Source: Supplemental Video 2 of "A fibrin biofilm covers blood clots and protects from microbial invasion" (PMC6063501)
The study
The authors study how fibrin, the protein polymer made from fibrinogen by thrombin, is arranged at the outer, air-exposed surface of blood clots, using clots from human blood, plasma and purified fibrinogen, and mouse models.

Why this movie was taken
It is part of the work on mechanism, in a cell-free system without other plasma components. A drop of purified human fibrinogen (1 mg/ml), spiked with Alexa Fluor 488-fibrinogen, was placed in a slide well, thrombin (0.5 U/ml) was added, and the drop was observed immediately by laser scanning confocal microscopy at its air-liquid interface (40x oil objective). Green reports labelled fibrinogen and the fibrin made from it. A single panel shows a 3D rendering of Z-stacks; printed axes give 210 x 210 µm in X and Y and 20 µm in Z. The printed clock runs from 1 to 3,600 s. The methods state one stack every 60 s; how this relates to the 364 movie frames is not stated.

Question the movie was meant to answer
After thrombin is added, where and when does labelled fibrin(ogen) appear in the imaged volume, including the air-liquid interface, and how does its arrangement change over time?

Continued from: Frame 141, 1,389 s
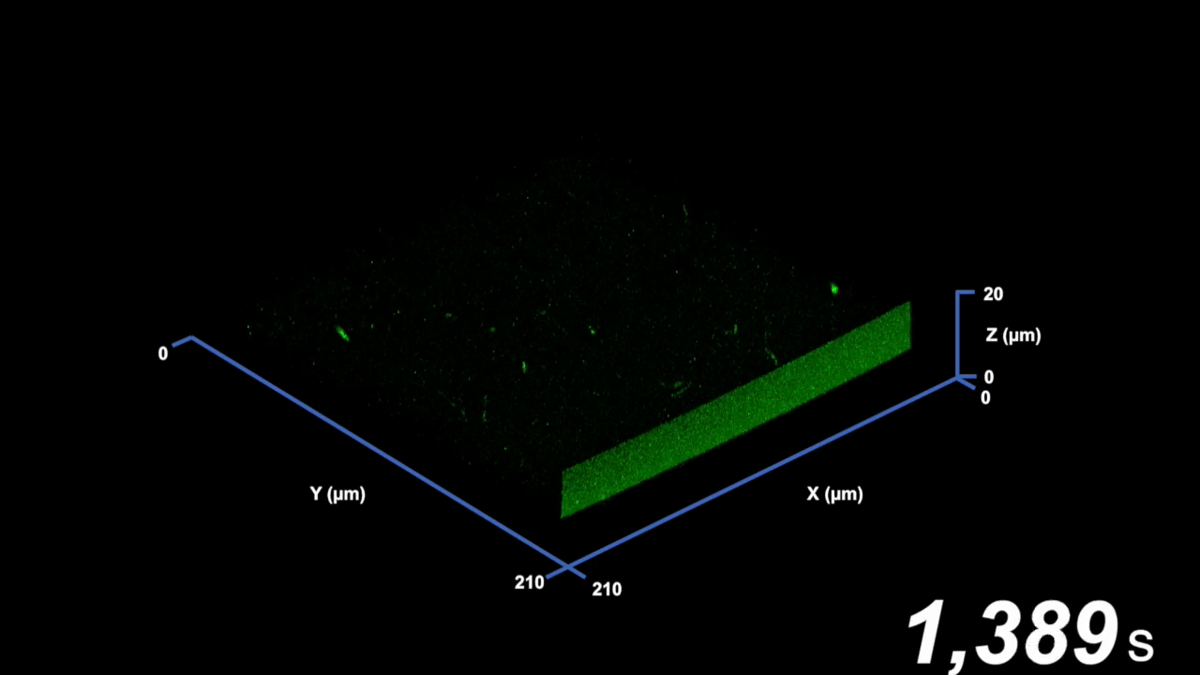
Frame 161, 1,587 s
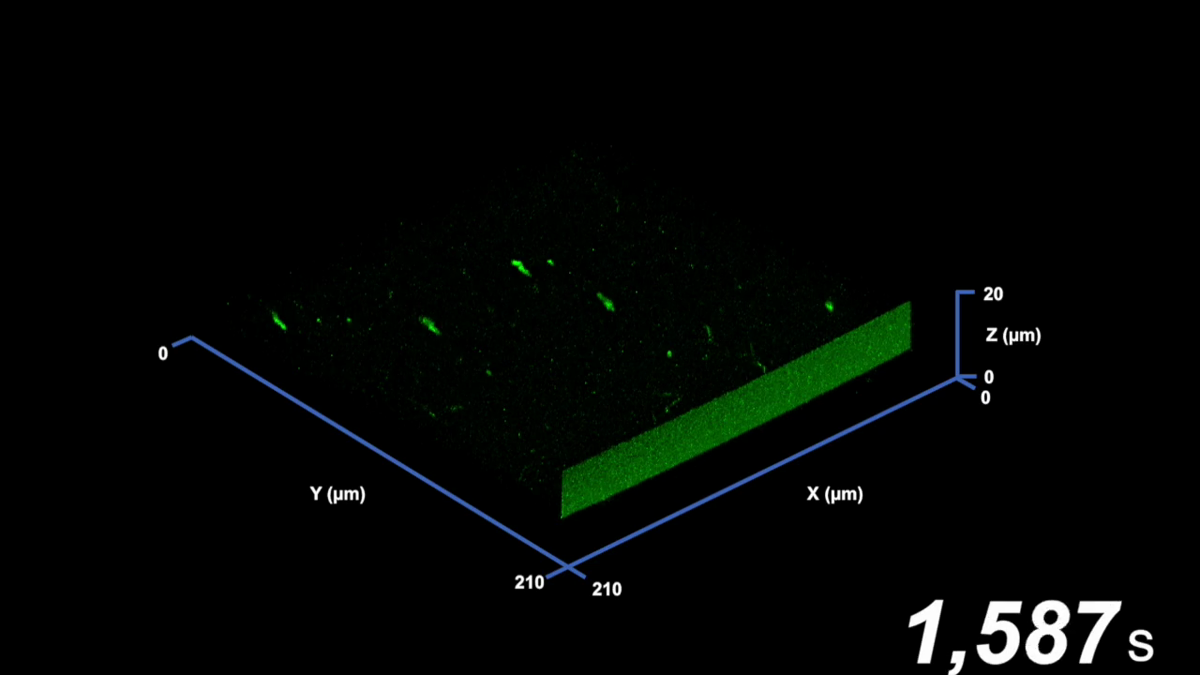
Fibrin's hold on its aggregates cannot be judged here, because only one new stack arrives, by about 1,458 s, and it is displayed again through 1,587 s; the apparent stillness is not arrest. In that one stack several bright clumps have entered view, obliquely elongated as before, so drift smear still cannot be separated from true shape.

Several short threads near the side sheet have plausible matches at 1,389 s, displaced by very roughly 10 µm. Their persistence in a displaced but recognisable form supports small fibrin strands or strand-like aggregates more than noise. Clumps farther away cannot be matched confidently, so how the liquid moved there is unknown.

The side sheet gains a few per cent more signal and its upper part approaches the brightness of the lower. The threads remain isolated, with no resolved network in the liquid behind the sheet.

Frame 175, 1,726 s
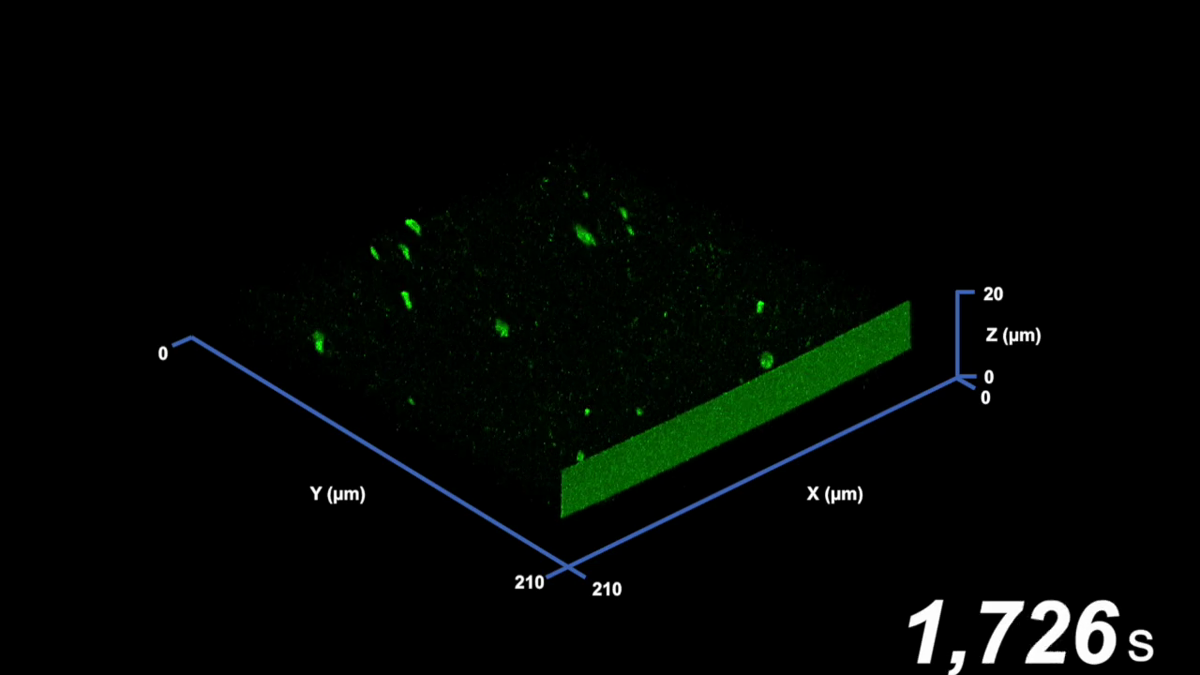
Fibrin has not arrested the labelled aggregates. Two new stacks arrive, by about 1,607 and 1,676 s. In each, some plausible matches shift together, mostly along the side sheet and slightly away from it, by roughly 15 µm and then 25-35 µm, though matching is uncertain in the second. Flow in the liquid behind the surface fits best; a gel anchored to the well or to the sheet would not allow this drift.

In the newest stack many aggregates look rounder and less aligned, so their earlier elongation is not a reliable sign of fibre growth. The short threads near the sheet also fade from view. They may have drifted out or changed depth, but they have not seeded a lasting network.

Faint puncta become more numerous, though only in the newest stack. The side sheet gains about 7% and is now evenly bright from bottom to top with little grain, the first time it looks uniform. The surface layer is therefore complete, at least on this display scale, before a lasting network appears in the liquid.

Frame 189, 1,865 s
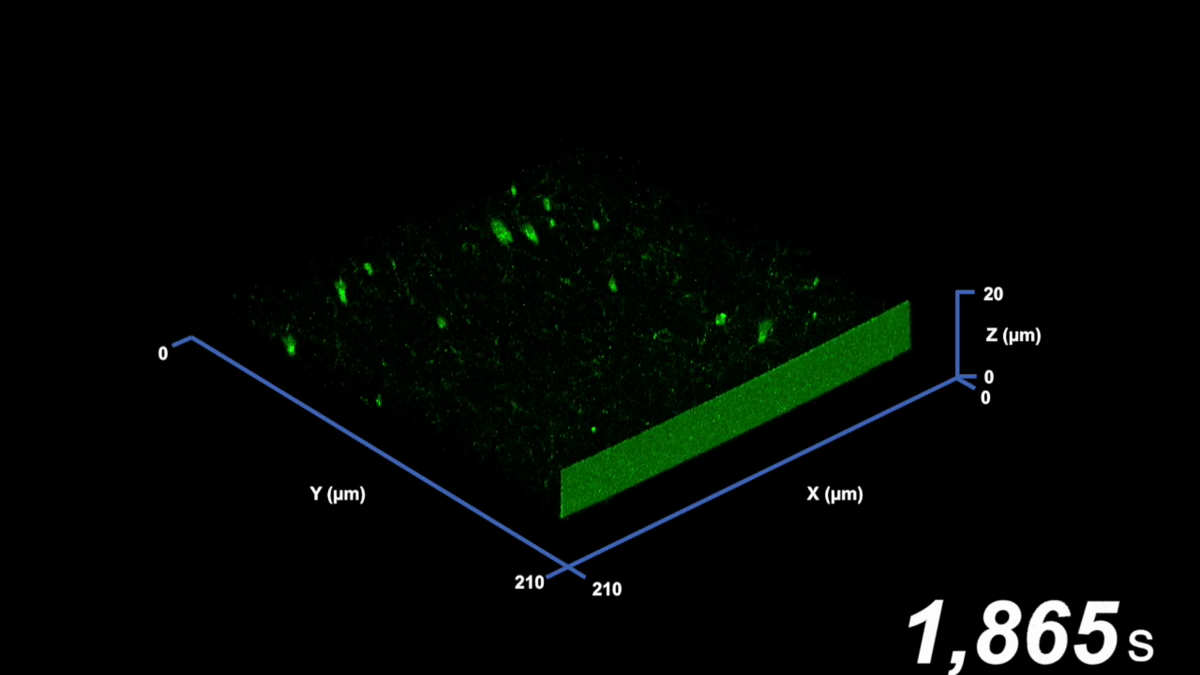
Fibrin may now be assembling as fine, short strands across much of the liquid behind the side sheet, while the surrounding material still flows. In the newest stack, present by about 1,815 s, faint specks become denser and many look like short threads pointing in different directions, already somewhat denser near the sheet than farther in. They are more widespread than the isolated threads reported at 1,389 s. Shared drift should not produce such mixed orientations, so small strands, probably bundled protofibrils, are a plausible reading. They do not yet join into a resolved network, and this is only one stack.

Over two stacks the larger aggregates keep moving obliquely away from the sheet, but unevenly. Plausible matches in the far part shift by very roughly 15 µm per step, while several near one lateral corner or the sheet shift by less than about 10 µm. Drag from assembling fibrin, strongest near the sheet, could cause this, but so could a swirling or shearing flow. The sheet's signal no longer rises, so on this display it has reached its maximum as the strands begin.

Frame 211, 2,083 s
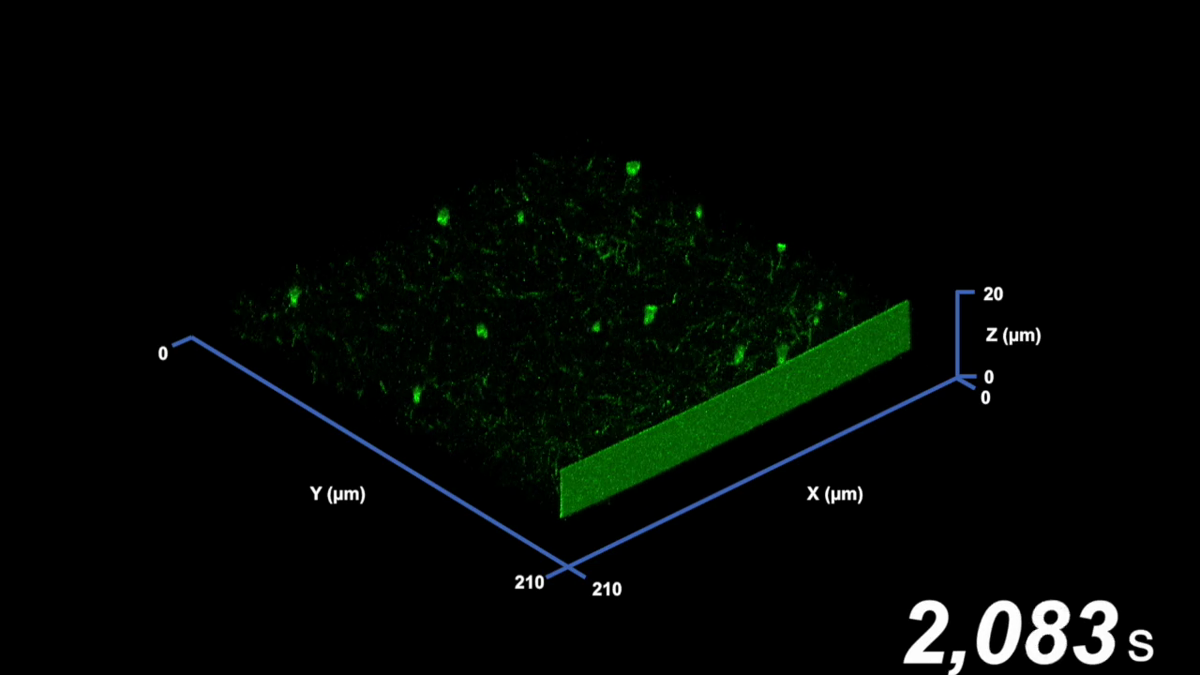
Fibrin is probably now assembling into strands that persist, most densely just behind the side sheet, and the material around them is becoming harder to move. The specks and short threads of 1,865 s become more numerous through successive stacks. By 2,083 s strands cover about 17% of the view just behind the sheet but only about 5% farther in; many are longer, curved or clustered, and they point in different directions. One cluster in the far half stays recognisable through the last three stacks, which argues for real bundles of protofibrils over noise. The gradient suggests that assembly starts at, or is fed from, the surface, although the oblique view may exaggerate it.

The large aggregates also slow. A similar arrangement is recognisable from about 1,974 s through two further stacks, most members shifting by roughly 10 µm or less per step. Those shifts differ in direction, so shared drift has given way to slow deformation. A loose, incompletely linked gel would fit, though fading flow alone could too.

The sheet also gains a thin bright line along its upper edge and upright end, the first hint of its thickness.

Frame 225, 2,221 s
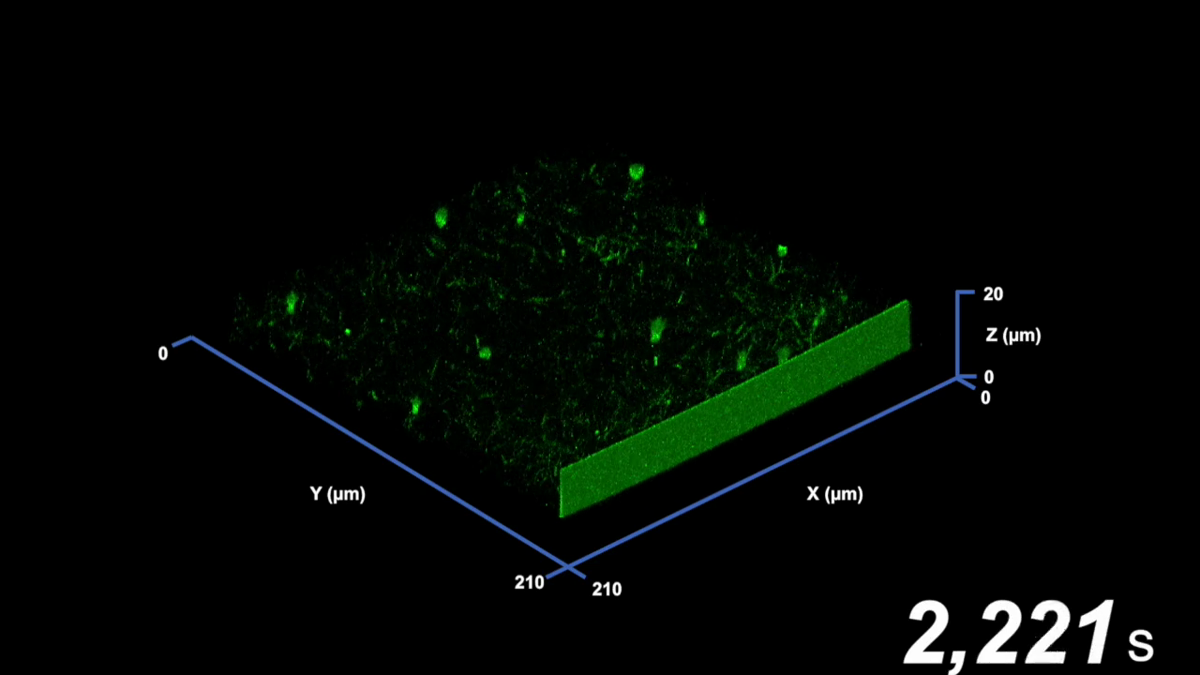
Fibrin strands are persisting and becoming more numerous, and the material carrying them is now hard to move, which supports a loose gel behind the side sheet more strongly than at 2,083 s. Most large aggregates keep the same arrangement through two new stacks (by about 2,152 and 2,221 s). Those in the far half barely shift, by only a few micrometres in total, and the strand cluster among them stays in place.

Aggregates in the middle and toward the near part move further, more in the first step than the second, so deformation is uneven and may be slowing. If they stay at one depth, they moved roughly 5-15 µm toward the near corner, but a change in depth of a few micrometres would look the same in this oblique rendering. A gel settling or contracting could do either; fading flow remains possible.

Strands thicken most just behind the sheet, where they cover about a fifth of the view against about 6% farther in. The sheet stays continuous and in place, and the bright line along its edges strengthens slightly. A sheet with a mesh behind it is the arrangement to expect if fibrin assembles both at the surface and in the liquid.

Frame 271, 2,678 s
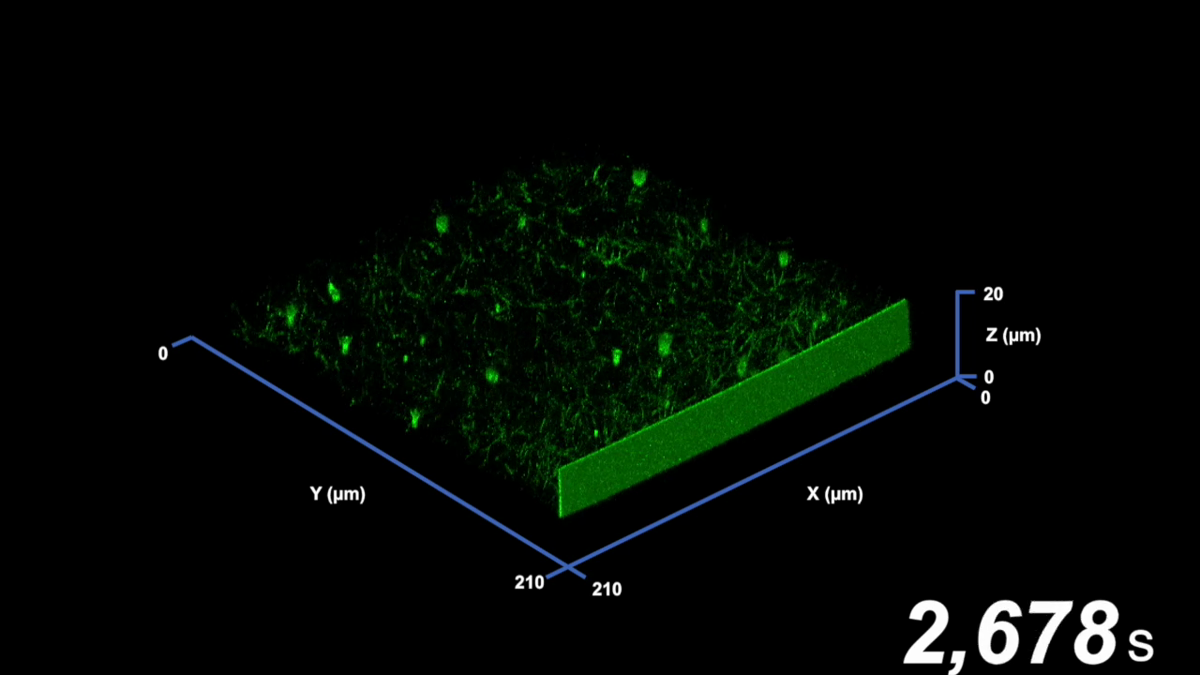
Fibrin has now set the material behind the side sheet into a loose gel: the nine or so large aggregates keep the same arrangement for over 450 s, and clusters of strands in the far half stay recognisable throughout. Thrombin-generated fibrin is still joining it, since strands become longer, denser and more often touching. Coverage of the view just behind the sheet doubles to about 42%, and farther in it rises from about 6% to 13%. Darker gaps remain between strands, so the mesh is open while the sheet beside it is continuous. The sheet's bright edge is now a distinct rim, very roughly 1 µm wide, so the sheet is probably thickening on its mesh side.

The arrangement also shifts slightly, mostly in one shared direction, by about 1-5 µm if read as depth, and less close to the sheet than somewhat farther in. Several new aggregates appear as specks by about 2,370-2,449 s and brighten in place, while one near the sheet fades. Material moving through the imaged depth would explain these changes; compaction of a gel held by the sheet could cause it, though focus drift may add. Local growth of the new aggregates is not excluded.

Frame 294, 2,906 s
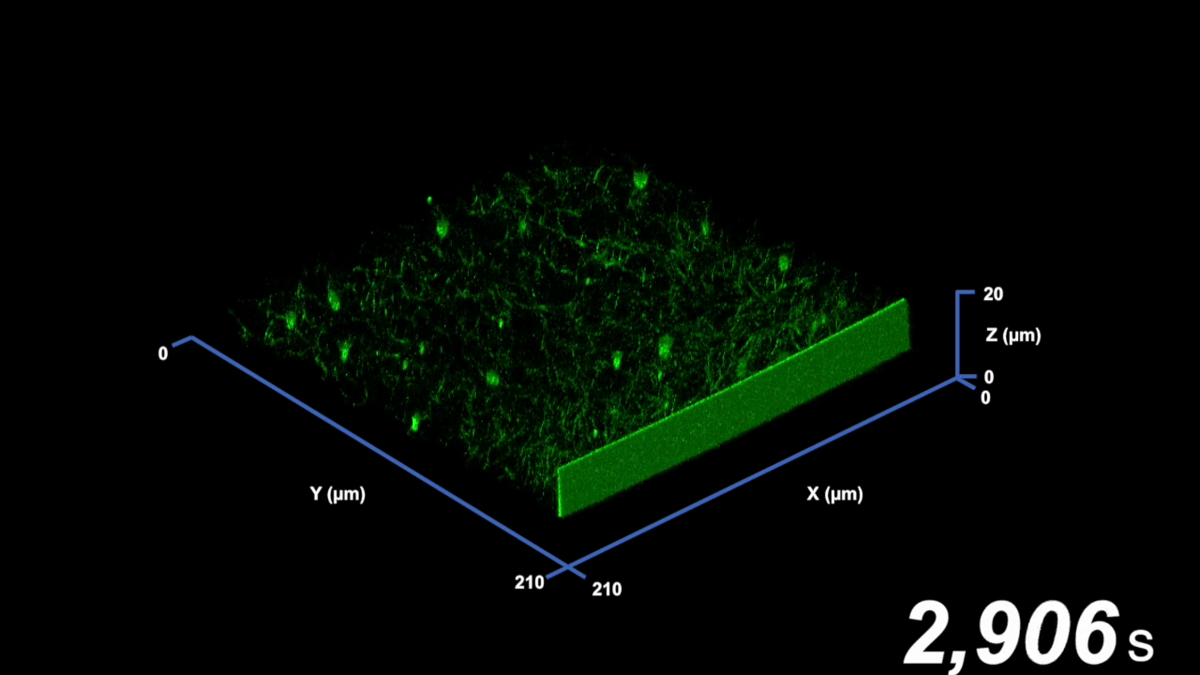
Fibrin keeps adding to both the mesh and the side sheet. Strands become denser and more often touch over successive stacks, covering about half of the view just behind the sheet and under a fifth farther in; the near part and the lateral corner away from the sheet, where coverage had been sparser, also gain. Thrombin-generated protofibrils lengthening and bundling would do this, although strands moving into the imaged depth would add to it. Dark gaps remain, so this is still an open mesh behind a continuous sheet. The sheet's bright rim widens to very roughly 2 µm, which suggests growth toward the mesh.

The large aggregates keep their arrangement and shift almost straight down in depth, by about 0.5-1.5 µm for most. Material close to the sheet moves only about half as far as material farther in. That gradient favours local compaction of a gel held by the sheet over focus drift alone, which should shift everything alike. A new aggregate, visible by about 2,797 s at the far lateral edge, fits entry across the volume's upper limit.

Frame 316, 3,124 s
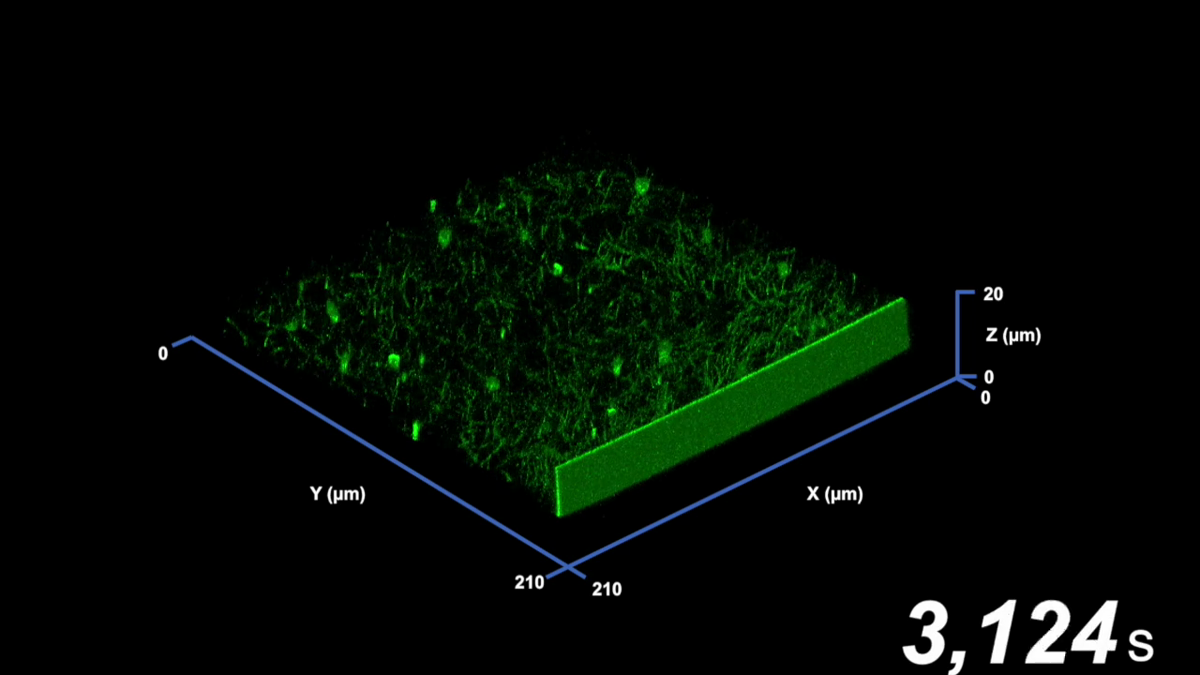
Fibrin keeps thickening its mesh while the gel shifts further in depth. Strands become longer, more numerous and more often touching, covering over 60% of the view just behind the side sheet and about 22% farther in. Continued joining and bundling of protofibrils is likely, though mesh moving into view would add to this. Near the sheet many strands look upright, but blur along the depth axis could stretch them that way. Dark gaps persist farther in. The sheet stays continuous and its rim keeps brightening, so it is probably still thickening.

The established aggregates keep their arrangement, so the mesh still holds them. Read as depth, most shift about 1-2 µm, material beside the sheet only about 0.7 µm, much as in the previous interval. Two compact aggregates, one in the far half and one toward the lateral edge, are clearly visible by about 3,015 s, as is a smaller one near the sheet; they remain bright while several older ones dim. Such turnover fits material crossing the imaged depth as the gel compacts; focus drift could contribute, and bleaching could add to the dimming.

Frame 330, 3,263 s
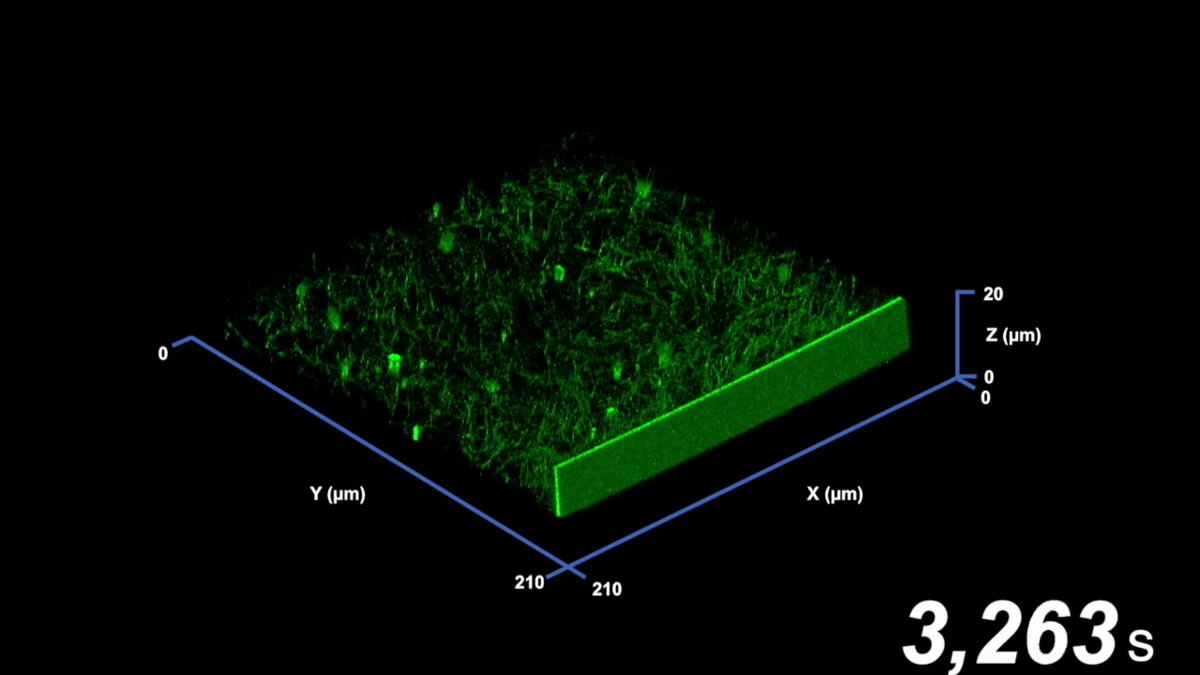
Fibrin continues to thicken its mesh and its surface sheet. Over two new stacks (by about 3,193 and 3,263 s) strand coverage steps up, most in the second, to about 74% of the view just behind the side sheet and 29% farther in, and faint strands appear at the extreme far corner. Continued protofibril bundling would do this, as would mesh moving into the imaged depth; so sharp a step may include a small change in depth or brightness. Dark gaps remain farther in. The sheet's rim widens to very roughly 2-3 µm.

The aggregates keep their arrangement, so the mesh still holds them. Read as depth, most shift about 0.5-1 µm, at a rate similar to the previous interval, and material beside the sheet still moves least. The brightest lateral aggregate becomes taller and boxy with a flat top, as if the upper limit of the imaged volume cuts through it and the shift reveals more. A new aggregate toward the lateral corner also fits entry across that limit, although local growth is not excluded.

The sheet's broad face continues a slow dimming while its rim brightens; bleaching or surface shading could explain that without fibrin loss.

